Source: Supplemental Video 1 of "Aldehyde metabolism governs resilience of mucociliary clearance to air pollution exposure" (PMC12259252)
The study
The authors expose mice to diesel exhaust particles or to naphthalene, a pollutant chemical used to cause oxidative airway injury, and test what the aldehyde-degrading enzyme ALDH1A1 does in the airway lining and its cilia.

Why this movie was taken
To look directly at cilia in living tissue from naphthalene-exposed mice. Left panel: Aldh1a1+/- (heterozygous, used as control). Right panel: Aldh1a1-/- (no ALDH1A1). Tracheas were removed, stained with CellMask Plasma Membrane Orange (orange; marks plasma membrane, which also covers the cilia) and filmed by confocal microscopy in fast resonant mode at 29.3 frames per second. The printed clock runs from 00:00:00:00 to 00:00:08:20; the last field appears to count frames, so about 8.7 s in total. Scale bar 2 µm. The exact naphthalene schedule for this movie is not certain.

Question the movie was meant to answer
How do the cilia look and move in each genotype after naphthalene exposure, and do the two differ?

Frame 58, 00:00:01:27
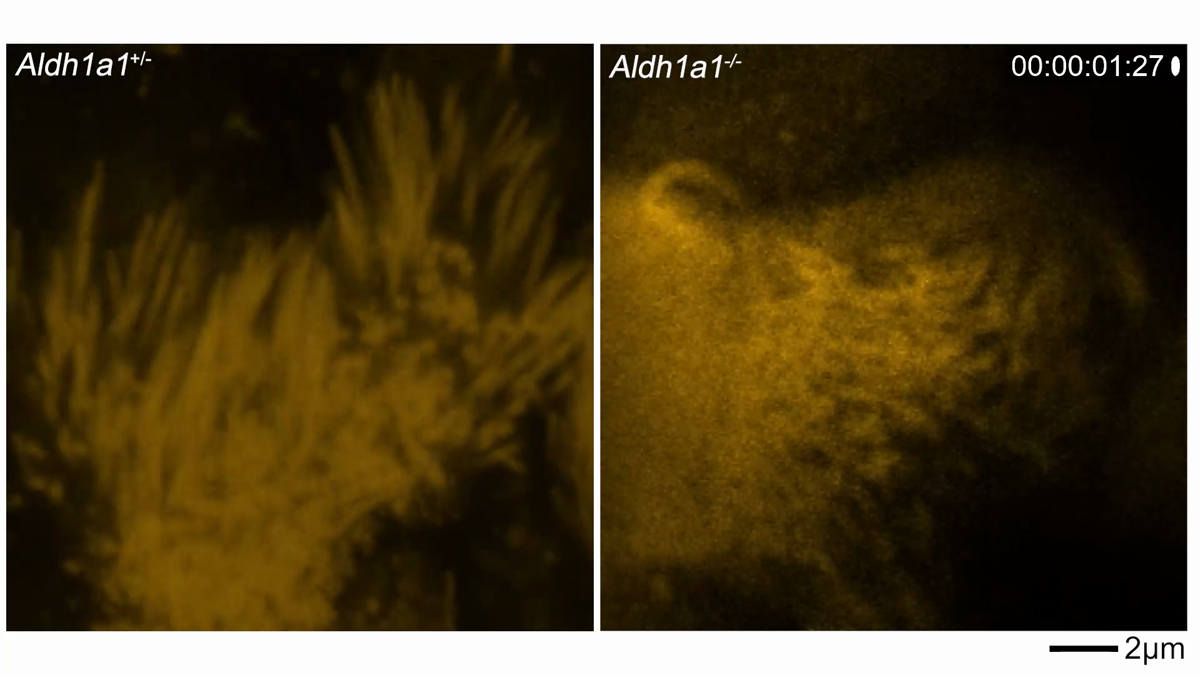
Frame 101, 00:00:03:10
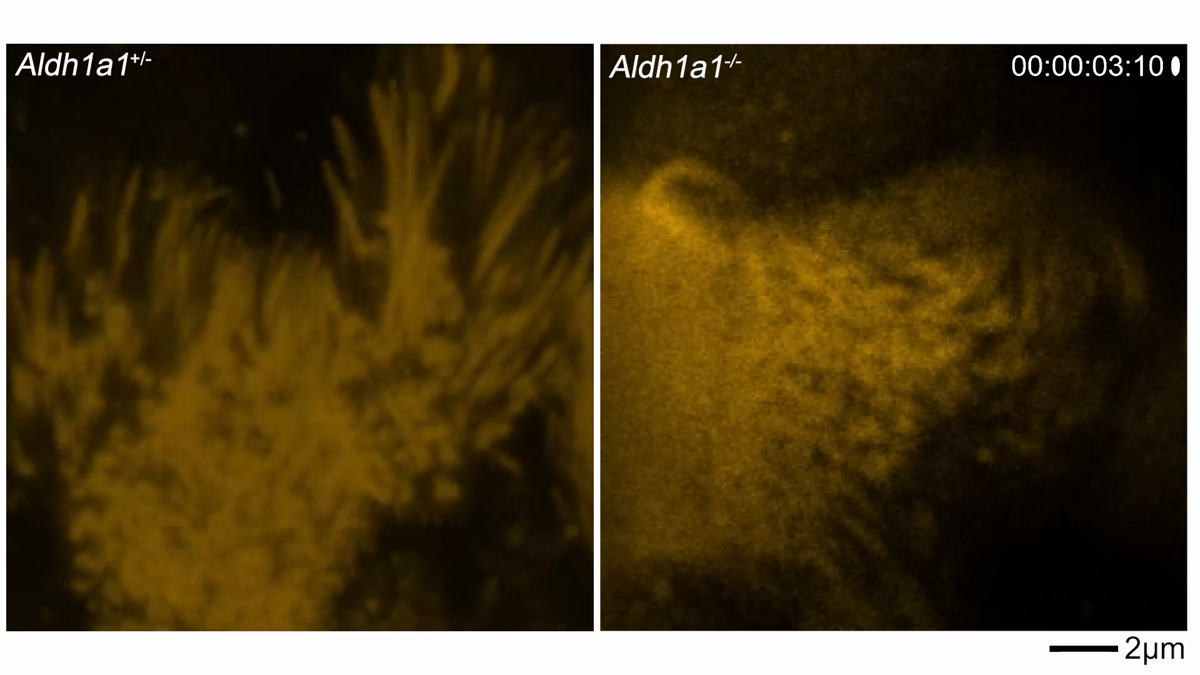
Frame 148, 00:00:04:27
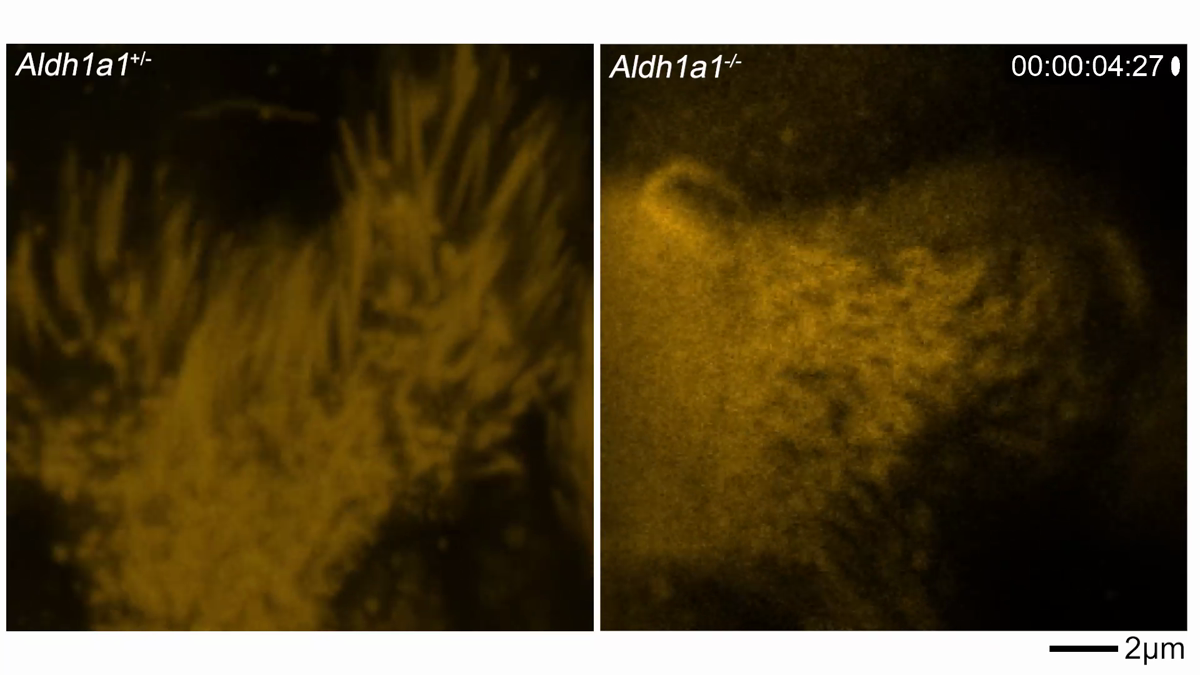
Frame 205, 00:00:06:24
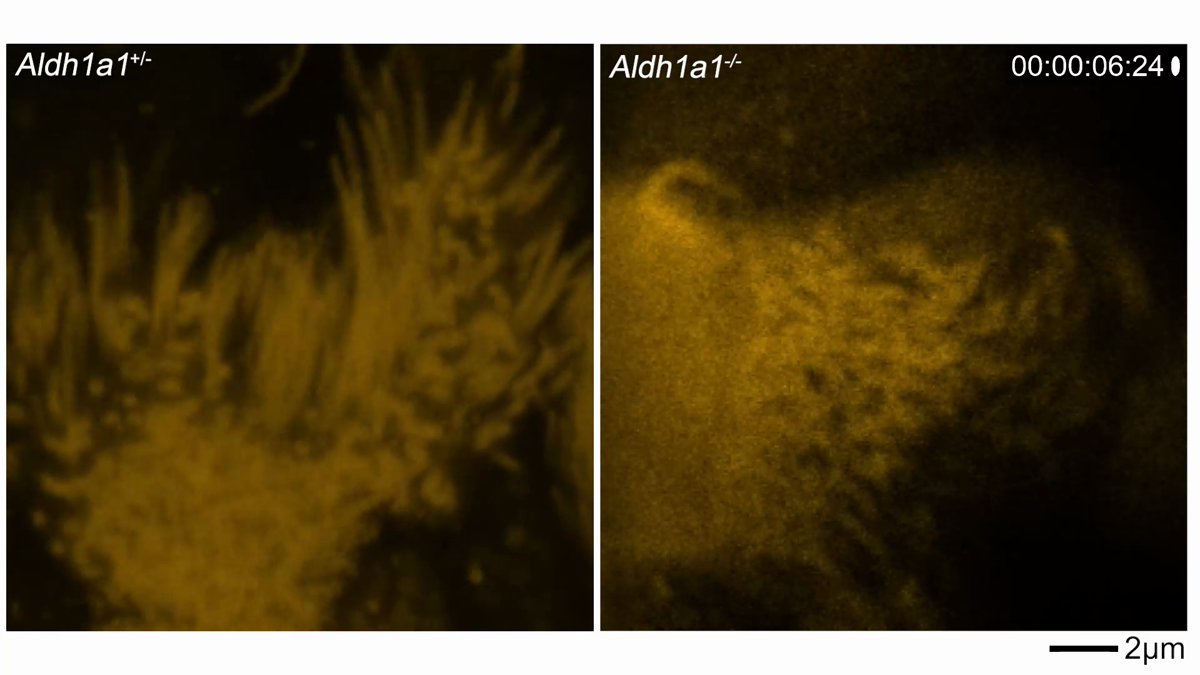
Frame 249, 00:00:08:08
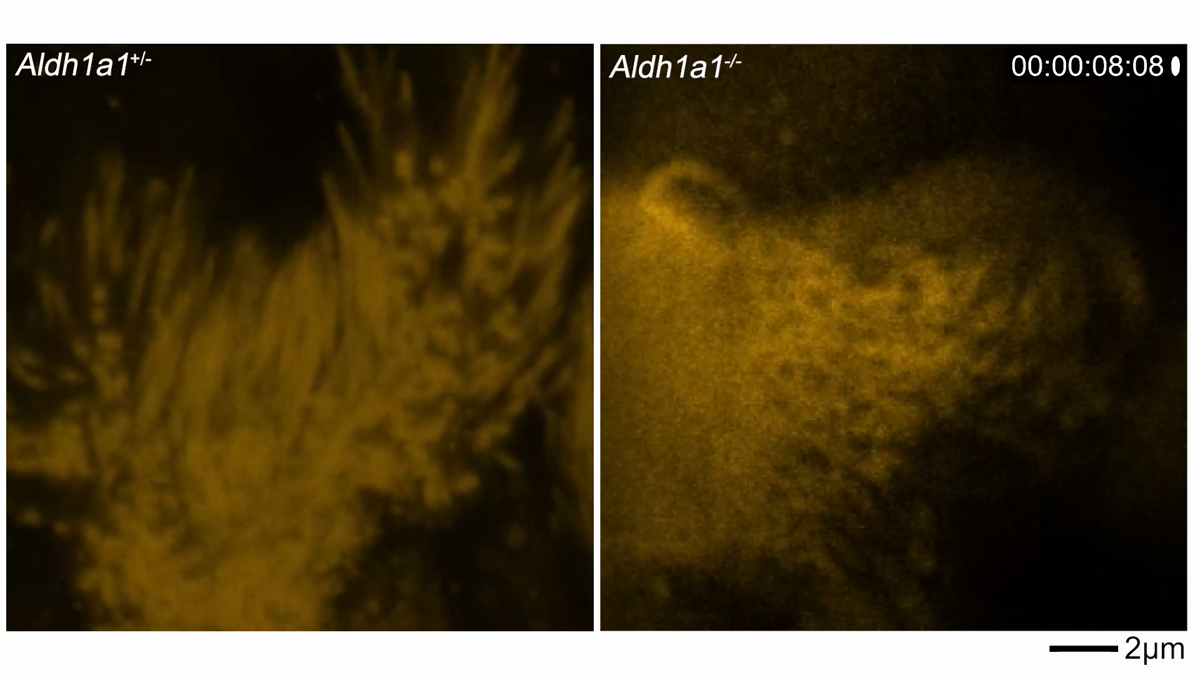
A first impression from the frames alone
The slow tuft makes one late, weak stroke without losing its earlier schedule, then beats slightly faster. Seen by eye in the kymograph: strong entries peak near frames 18, 37, 61, 84 and 105, about 22 frames apart. The next is late, broad and low (about frame 133), yet the following strong one falls near 148, about two normal periods after 105. Later peaks (about 168, 188, 207, 225, 245) are nearer 19-20 frames apart. The filament hovers beside this tuft during the anomaly. Inference: one stroke was obstructed or tilted out of plane while the underlying rhythm continued, possibly through contact with the filament; the faster beat afterwards might be a mechanical response. Earlier notes treated this tuft as having a steady pace. Coincidence in time is not cause, and only one event is seen.

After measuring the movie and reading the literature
Edge of one cilia tuft misses one withdrawal
In one slowly beating tuft of airway cilia, part of the left edge stayed out through one withdrawal in a single beat while the tuft's centre kept its rhythm; the nearby thread visibly touched it only afterwards, and the later speed-up is not established.

What cannot be tested comes first: whether the same cilia truly paused needs three-dimensional tracking, and cause needs an experiment. There is one event, in one tuft, in one movie; no other movie shows cilia.

The first reader saw a late, weak stroke at the left margin of the slow heterozygous tuft, a schedule kept, and then faster beating. The intensity pattern is real: 6 of 7 margin boxes have their peak at 130-133, mostly low. Its meaning changes in the raw frames. The margin swings out on time at about 120. In rows 170-215, 1 of 12 expected withdrawals is then missing: the edge stays out 37-39 frames, against 8-19 in the other cycles of that band. An outermost cilium or thin bundle is seen almost still while its neighbour goes and returns.

The hold is narrow. It is the longest run in 10 of 20 unsaturated settings: all or nearly all in rows 170-220, but 1 of 10 higher up. Fixed columns and boxes do not show it, one lower band has an equal run from 177, and filling dips during it. A change of plane or of overlap could therefore give much of the picture; tuft amplitude also shifts from left and centre to right over several beats.

The kept schedule holds for the tuft centre and the main margin mode. The narrow margin strip stalls, and its two-cycle gap is 48 frames, not 42.

The filament is a weak cause. While the margin was already out, its visible end lay about 1.2 um away; the visible touch came at 141-146. A second touch at 168-170 gave no long hold in rows 170-215, though a lower band did have one from 177. Out-of-plane contact is untested.

Acceleration is not established: 21.0 to 18.8 frames, p=0.19, or p=0.83 in other rows. It begins before the event and is absent in centre and right, though the narrow box goes from 21.9 to 19.3.

Irregular cycles are not rare here: 9 of 48 tuft boxes have runs of at least 28 frames, and 4 of 14 rhythmic columns elsewhere reach 1.4 periods; these are overlapping, not independent samples. The regular missing frame in the left panel cannot make one missed withdrawal but would make frequencies about 10% too high if acquired at 29.3 fps.

The paper reports no single-beat timing in the passages and figures seen. The nearest opened work, PMC3973360, describes altered strokes beside an on-time partner in algae. I rate this a single ordinary irregularity of low interest.

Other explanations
(1) Plane or overlap change only, about 0.38: FOR, left and centre amplitude falls from about frame 105 over several beats while the right side rises, the parked cilium dims at 143-148, the effect is confined to some rows. AGAINST, no in-plane drift above 0.5 px and a sharp, near-fixed cilium at 137-142. (2) Filament contact as trigger, about 0.12: FOR, end at the parked tip at 141-146; after the second visible touch at 168-170 one lower band has a 39-frame run from 177. AGAINST, at 123-126, after the margin was already extended, the visible end was about 40 px (1.2 um) away in plane; filament near at 102-106 in a normal cycle; no long hold at rows 170-215 after the second touch (10-15 frames). Contact out of plane is untested. (3) Mechanical acceleration, about 0.04: p=0.19 and 0.83; the fall starts in windows before the event; centre and right do not speed up. AGAINST my dismissal: the narrow margin box does show 21.9 to 19.3. (4) Splice or frame-drop artefact as cause, about 0.01: uniform 9-frame cadence, no frozen frames, neighbours steady at 6.1-6.5 and 8.1-8.5 frames.

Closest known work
Nearest opened: PMC3973360 (passages), Chlamydomonas phase slips: one flagellum enters an attenuated, about 30% faster stroke for whole beats while the other keeps its rhythm. Same: transient altered stroke beside an on-time neighbour. Different: two algal flagella, many events, high-speed imaging. Left as new: only that one such-looking event occurs at the edge of a mouse tracheal tuft. Also opened in passages: PMC7616081, noisy interbeat intervals and recovery after fluid forcing in Chlamydomonas; PMC4113993, phase slips between Volvox flagella at intermediate spacing; PMC5532211, air puff raises beat frequency in mouse nasal cultures, maximal at about 15 s, unlike a change within seconds here. PMC6197291 opened but only header and reference passages came back; abstract only: isolated mouse tracheal cilia beating under bead load.

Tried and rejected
Stroboscopic aliasing: not formally excluded; smooth motion, unsheared cilia and smoothly decaying frame correlation (0.74, 0.50, 0.32) argue against it. Drift: none in plane, mean brightness steady in most regions. Key frames as the source of the 9-frame jumps: sharpness hardly changes, flow jumps. Whole-tuft phase after about frame 190: amplitude too small. Fixed-template phase outside its own window: direction reverses. Wide-search template tracking: jumps to look-alikes. Margin hold in rows 210 and below: threshold saturated. Earlier statement that the hold exceeds every other cycle of the movie: withdrawn, true only for rows 170-215.

